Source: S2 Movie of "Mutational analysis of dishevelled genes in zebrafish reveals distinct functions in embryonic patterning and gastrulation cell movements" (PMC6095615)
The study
The authors make maternal and zygotic mutants of zebrafish dvl genes, which code for proteins that relay Wnt signals, and examine body patterning and the cell movements of gastrulation. In normal gastrulation, lateral cells converge toward the dorsal midline while the body axis lengthens.

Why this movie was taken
It is a reference for comparing cell movements in wild-type and dvl mutant embryos. It shows lateral cells of a zygotic trilobite/vangl2 mutant, which lacks normal function of a planar cell polarity (Wnt/PCP) gene. Single panel, transmitted light (differential interference contrast), no fluorescent marker. The notochord lies toward the right side. Coloured dots and lines mark ten randomly selected cells and their paths; colours only tell cells apart, and some are used twice. Recording was at 90% epiboly, embryo in low-melting agarose. The methods state one image every 30 s for 60 min; this file has 60 frames, so the interval between its frames is uncertain. No clock or scale bar is visible.

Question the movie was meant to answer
In what direction, and along what kind of path, do lateral cells move in this mutant?

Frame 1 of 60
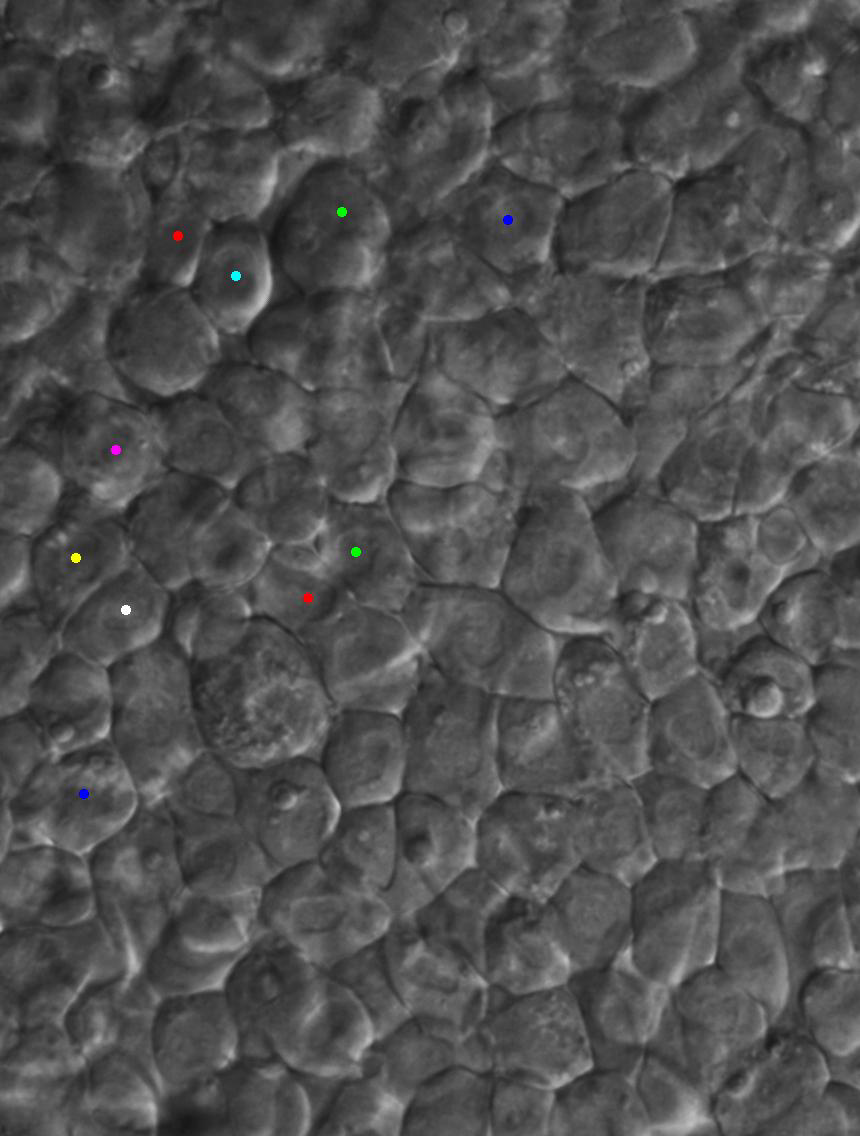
These are deep cells in the lateral flank of a zebrafish gastrula at 90% epiboly, when the blastoderm has nearly enclosed the yolk. In normal embryos, lateral cells at this stage migrate toward the dorsal midline, where the notochord forms. As gastrulation ends they elongate and align mediolaterally, and intercalation between neighbours narrows and lengthens the axis. Vangl2, a membrane protein of the planar cell polarity pathway, works with Wnt/PCP signalling through Dishevelled to orient cell protrusions and the actomyosin machinery. Other studies show that trilobite mutants still specify their tissues but converge and extend poorly. The movie therefore asks whether cells without normal Vangl2 function still head dorsally, and how straight their paths are.

At this starting point the cells are tightly packed, with rounded or polygonal outlines and no obvious shared mediolateral elongation. That fits weak planar polarity, but one frame without a wild-type comparison cannot establish it. Pale nuclei show in several cells, and one large, rounded, coarsely granular cell stands out; its identity is unclear. The ten marked cells mostly start on the side farther from the notochord, so dorsal convergence would carry them across the field toward it. No paths exist yet, so movement cannot be judged.

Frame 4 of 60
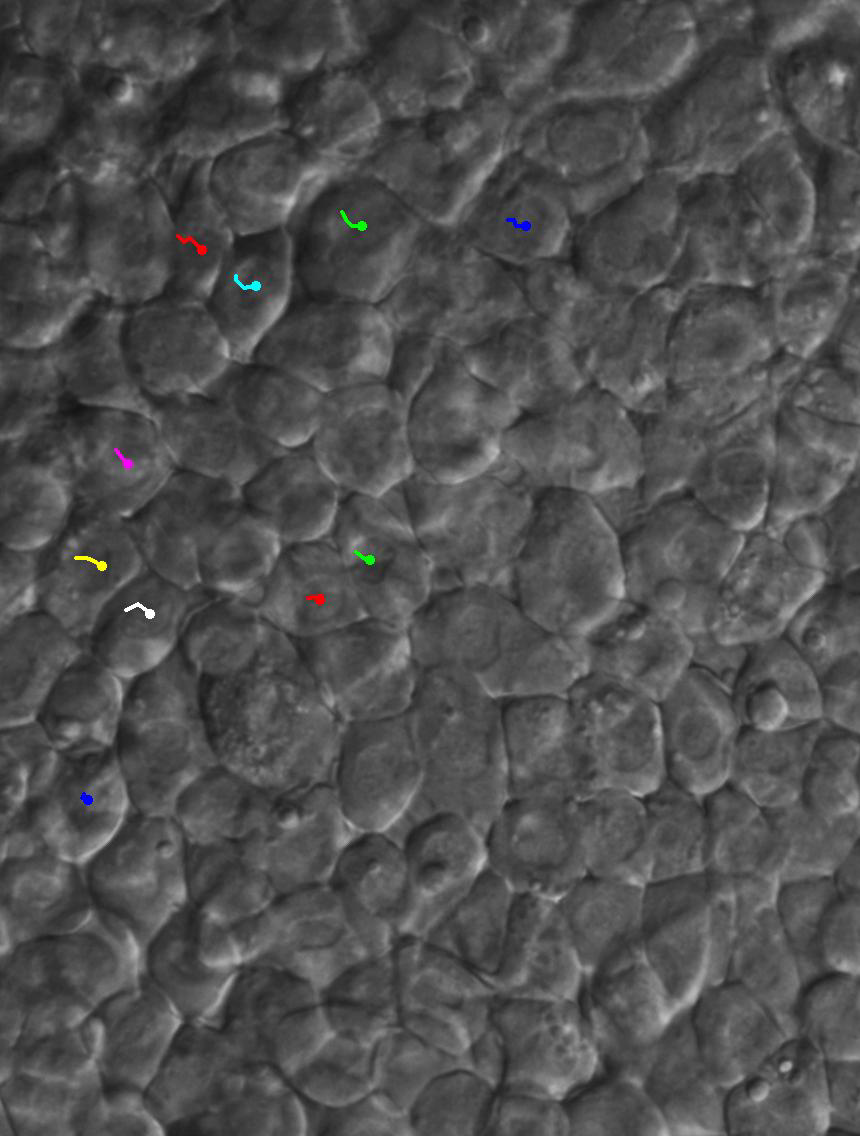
The lateral cells are already shifting toward the notochord, so dorsally directed movement is not abolished without normal Vangl2 function. All ten marked cells have a dorsal component to their short paths, most of them covering roughly a tenth to a quarter of a cell diameter, but one of the most lateral cells has barely advanced. Most also slip along the body axis, and several paths bend or zigzag, which would fit cells whose motility is intact but poorly oriented.

Marked neighbours stay together, with no clear intercalation between them, so this is mostly shared movement, perhaps cells carried with the sheet. Unmarked cells nearby shift in a similar direction, so some of it could be whole-embryo drift; the uneven distances argue against drift alone. One marked cell changes from oval to tapered, probably through protrusion or squeezing by neighbours, though a slight focus change could contribute. Shared mediolateral elongation is still not evident, and these paths are too short to judge persistence.

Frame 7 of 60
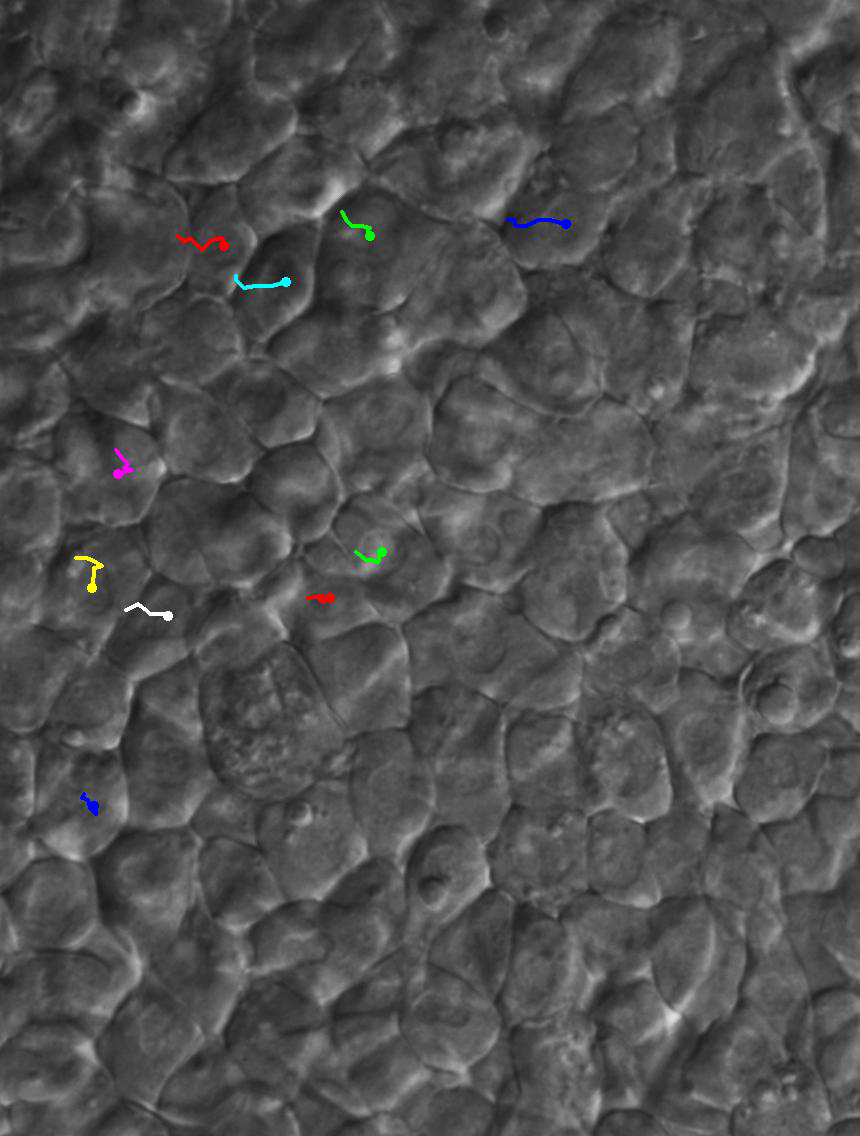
The lateral cells now move less in unison: most still advance dorsally, but at very different rates. The marked cell nearest the notochord goes fastest, covering about two fifths of a cell diameter along a nearly straight path, while several others gain only about a tenth. Two of the most lateral cells lose dorsal ground. One turns over several frames to travel mainly along the body axis, while its immediate neighbour continues dorsally; the other backs up mainly in the last step, which could be tracking jitter.

Unmarked tissue across the field also shifts, by about a tenth of a diameter both dorsally and axially, so shared flow or embryo drift could supply much of the smaller gains. It cannot explain the fast cell or the reversals, nor why the large granular cell almost stands still. Probably the cells still sense a dorsal cue but, without normal Vangl2, hold their protrusions to it less steadily; contacts with neighbours could also deflect them.

Near the fastest cell, another cell outline becomes clear between two marked cells as they separate. It may be intercalating or simply entering focus. Shared mediolateral elongation is still not evident.

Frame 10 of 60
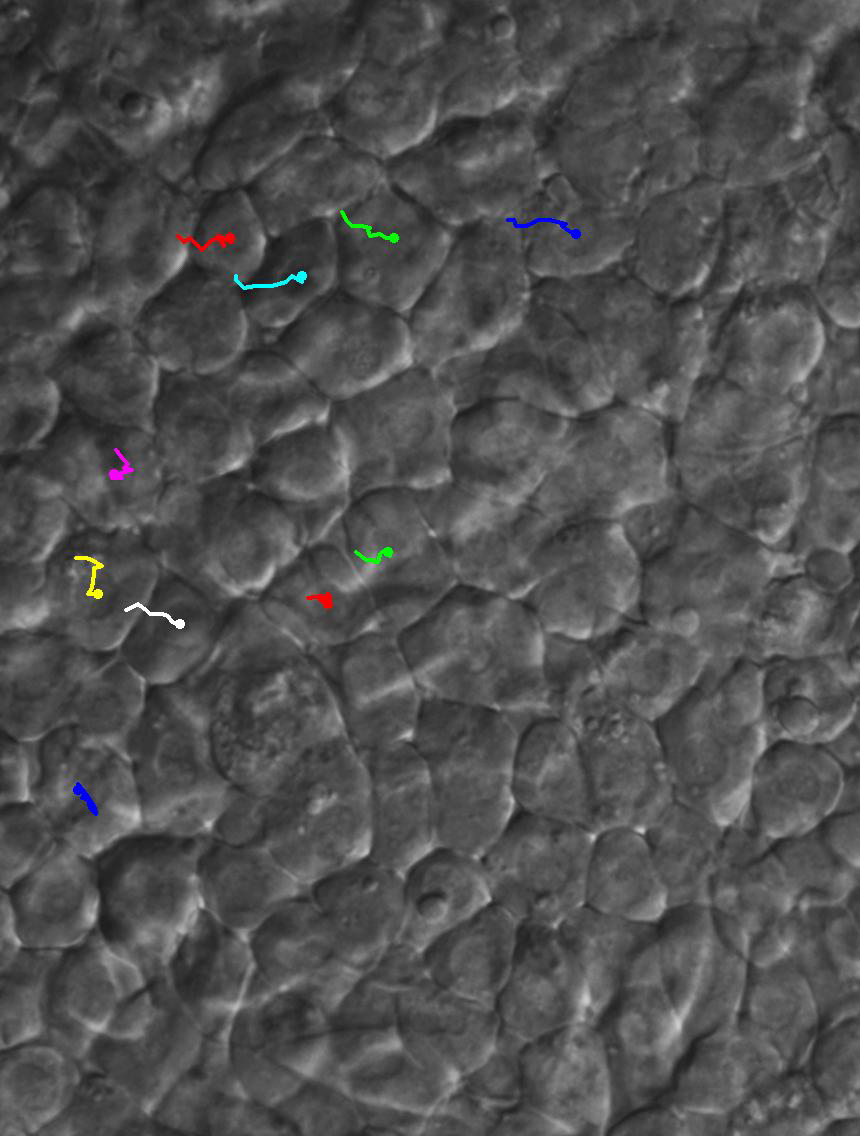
The lateral cells are losing dorsal persistence to different degrees, so the group now converges weakly. One marked cell still gains about a quarter of a cell diameter toward the notochord, and the previously fastest cell, nearest the notochord, slows and bends along the body axis. Several others gain a tenth or less, and one of the two adjacent marked cells mid-field stalls.

The most lateral cells are the least consistent. One track returns to its starting point and slightly beyond, although that cell's outline barely moves with it, so the marked point may partly be shifting within the cell. Another cell stays where it had backed up, making jitter less likely than I suggested; the cell that had turned along the axis curves slightly dorsally again.

Such stalling and redirection fit protrusions poorly stabilised without normal Vangl2, though crowding by neighbours could also cause them. Small wedge-shaped profiles at junctions nearer the notochord change size, but focus shifts make intercalation uncertain. Shared mediolateral elongation remains absent.

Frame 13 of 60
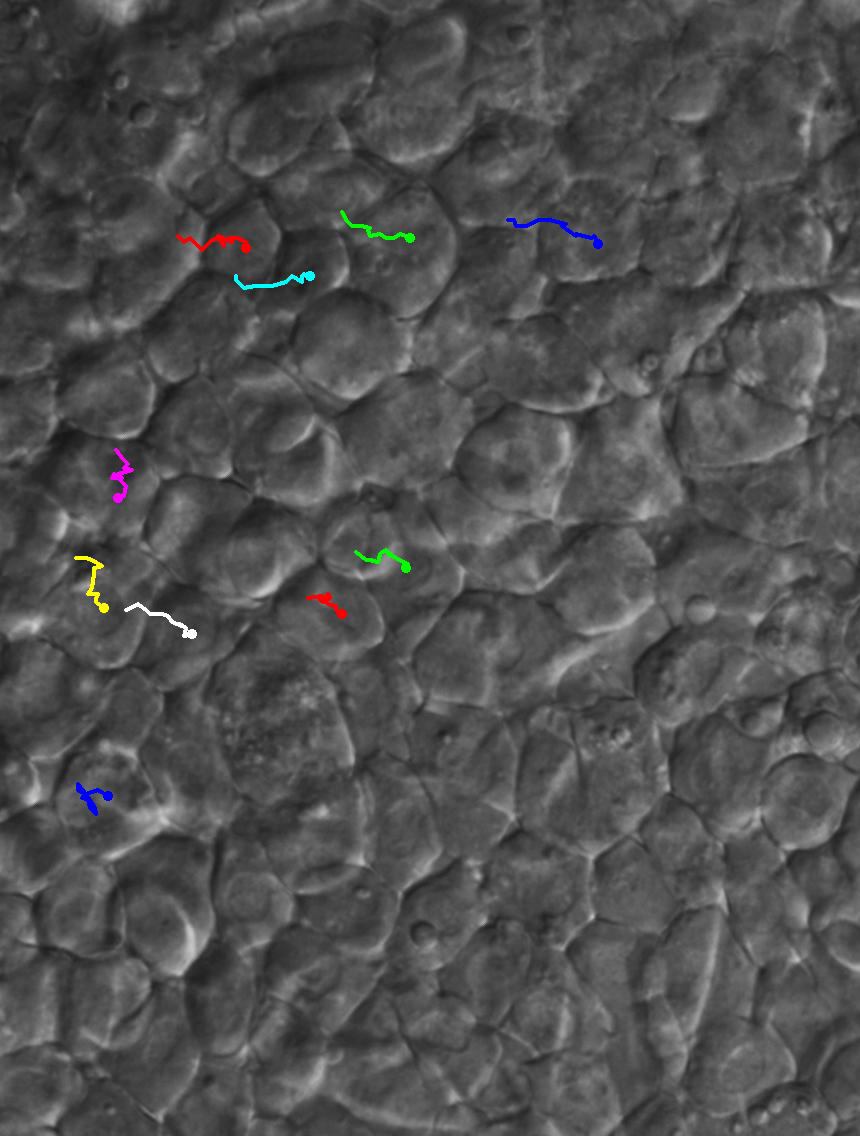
The lateral cells regain weak dorsal convergence, but many of their paths slant along the body axis. All ten marked cells make a net dorsal gain, most of a sixth of a cell diameter or less. The stalled mid-field cell resumes, so its stop was a pause rather than lost motility. The most lateral cell that had returned to its start now swings dorsally by about a third of a diameter, spread over all three steps. Its outline shifts too, so at least some of this is cell movement.

The cell that had backed up and the one that had turned along the axis both travel mainly axially, in the same direction. The granular cell and much of the unmarked tissue shift about a tenth of a diameter both dorsally and axially, so tissue flow or slight embryo movement adds to both components. Beyond that shared shift, variable steering without normal Vangl2 remains the likely explanation.

Nearer the notochord, a narrow, slanted profile appears between neighbours, possibly a wedging cell or protrusion, but the focal plane also changes. Shared mediolateral elongation is still not evident.

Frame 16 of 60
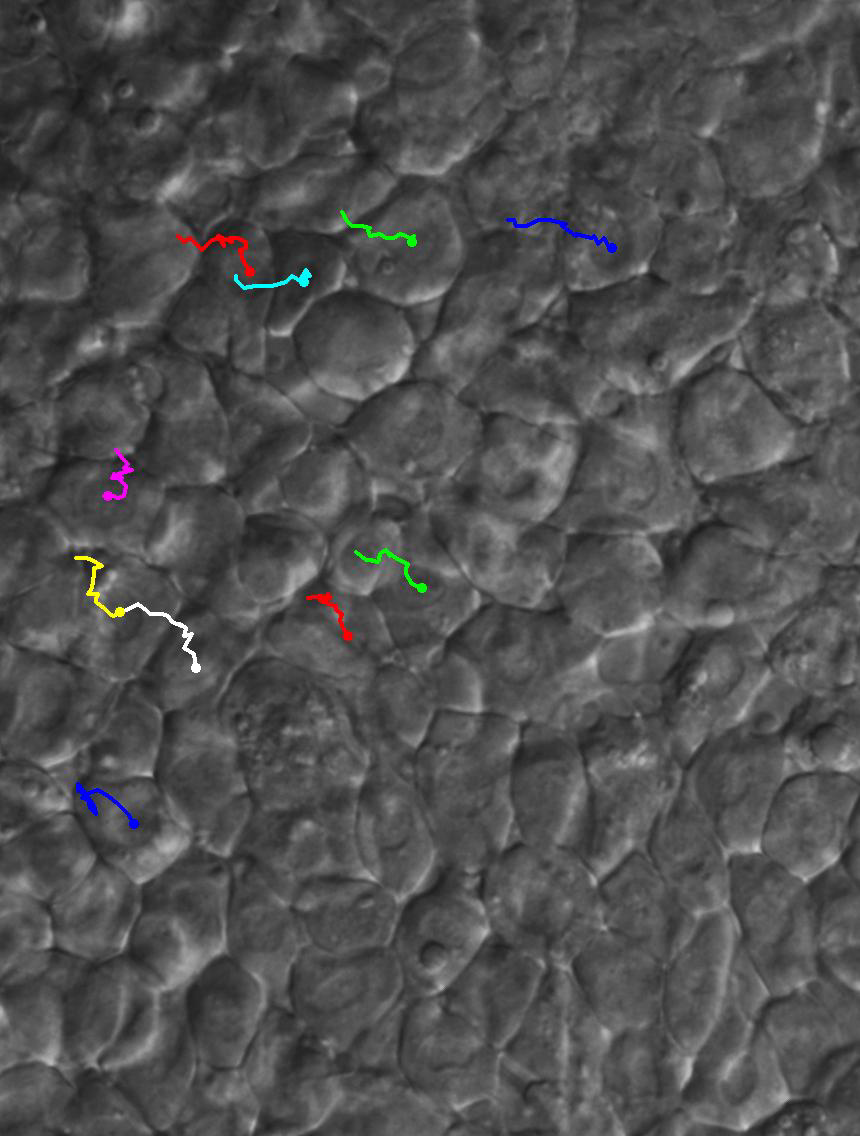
The lateral cells now turn away from a direct dorsal path, so convergence is weak while movement along the axis dominates. Five of the ten shift a fifth to a third of a cell diameter in the same axial direction. One of these, a far-lateral cell that had earlier reversed, also advances dorsally by about a quarter, smoothly over all three steps. The uppermost mid-field cell nearly stalls and two others lose a little dorsal ground, so these cells again fail to hold a heading.

Much of the axial motion is shared: the granular cell and unmarked cells beyond it shift a fifth to a quarter of a diameter the same way, while cells toward the opposite end move less than half as far. This graded flow fits tissue stretching or regional flow better than a uniform slide of the embryo, and it probably adds to poor steering without normal Vangl2.

The advancing far-lateral cell becomes more angular, perhaps through protrusion or squeezing, though focus also changes. No shared mediolateral elongation appears; several unmarked cells are instead longer along the axis.

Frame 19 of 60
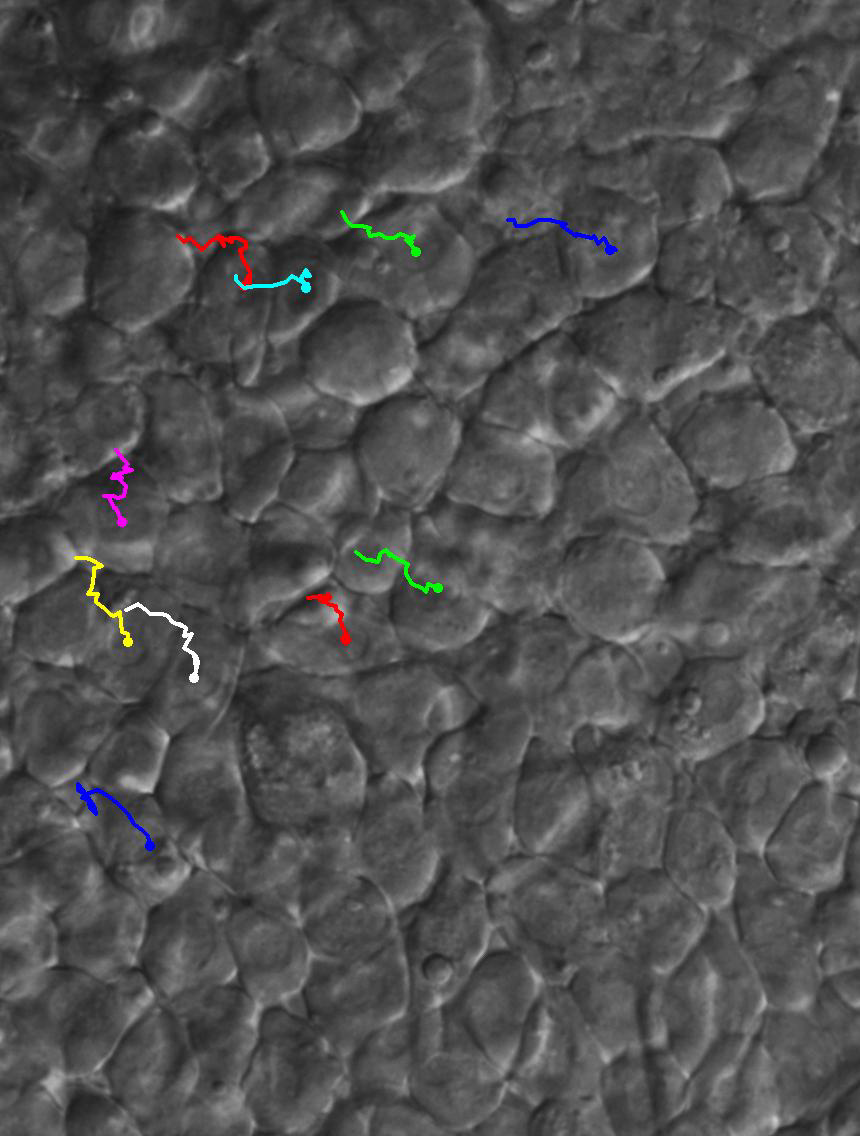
Dorsal convergence falters further, and the cells increasingly differ in how they move. Two far-lateral cells and one of the adjacent mid-field pair gain about a seventh of a cell diameter toward the notochord. Most others gain almost nothing, and the initially fastest cell, nearest the notochord, has stopped. Three far-lateral cells still travel a quarter to a third of a diameter along the axis.

Unmarked cells also shift about a tenth the same way, so the slower axial movements are largely explained by shared flow or embryo drift. The far-lateral cells exceed that background, probably through their own motility or local pushing. One of their neighbours briefly reverses and then recovers, again fitting poor steering without normal Vangl2.

The mid-field pair separates because one advances while the other stalls, with no clear cell inserting between them. A thin, slanted line sharpens dorsal to the far-lateral cell nearest the granular cell; it could be a protrusion or a cell edge, as focus also changes. Cells still lack shared mediolateral alignment.

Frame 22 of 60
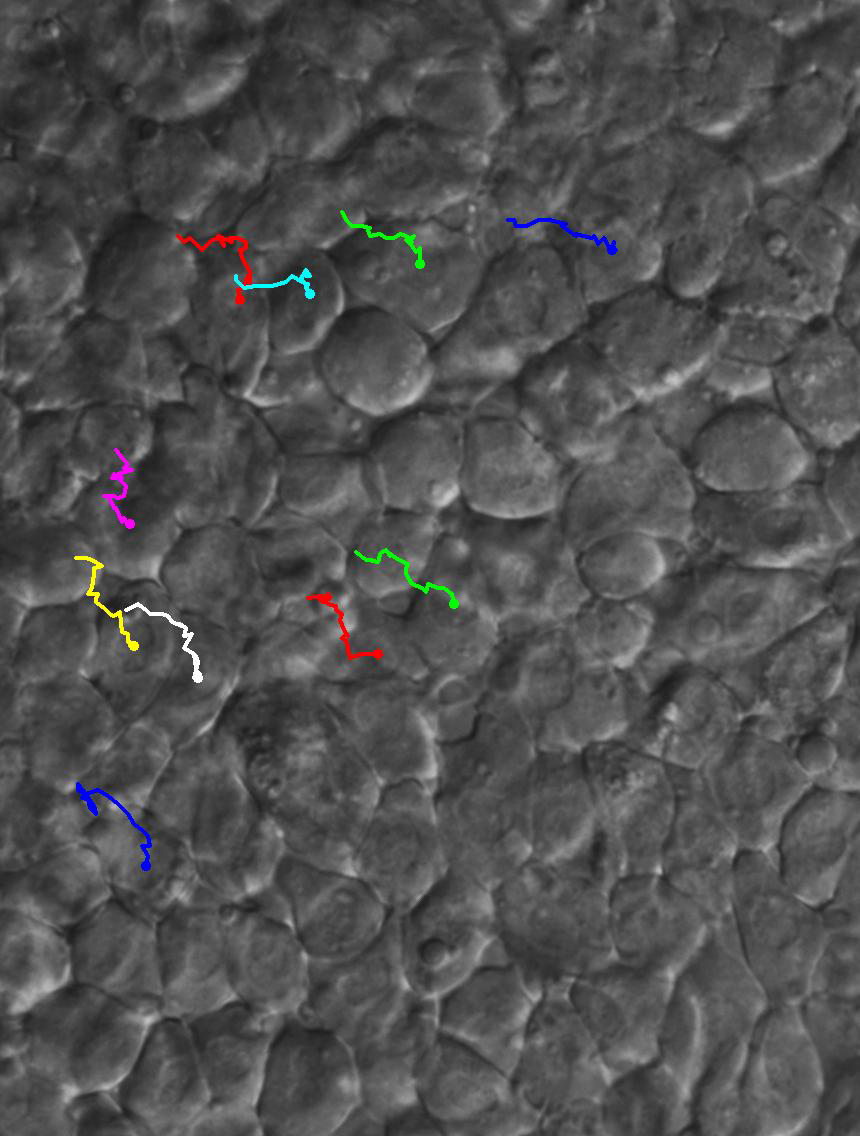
Dorsal movement now becomes concentrated in the mid-field pair, while the rest of the flank converges little. The partner that had stalled first slips along the axis, then turns sharply and gains nearly a third of a cell diameter toward the notochord. Its neighbour advances about half as far, so the gap between them narrows. Their earlier separation was therefore a difference in timing, not lasting divergence. The late turner's outline is blurred, so part of its jump could be tracking error.

Most other marked cells gain less than a tenth of a diameter, and two far-lateral cells give up a little dorsal ground while moving axially. An unmarked cell toward the opposite end, identifiable by its vesicle, moves the other way along the axis, which weakens uniform embryo drift as the explanation here. Intermittent motility with unstable steering, plus local pushing, is more likely.

The large granular cell changes from boxy to obliquely tapered, perhaps squeezed by neighbours, though focus also shifts. Shared mediolateral alignment is still absent.

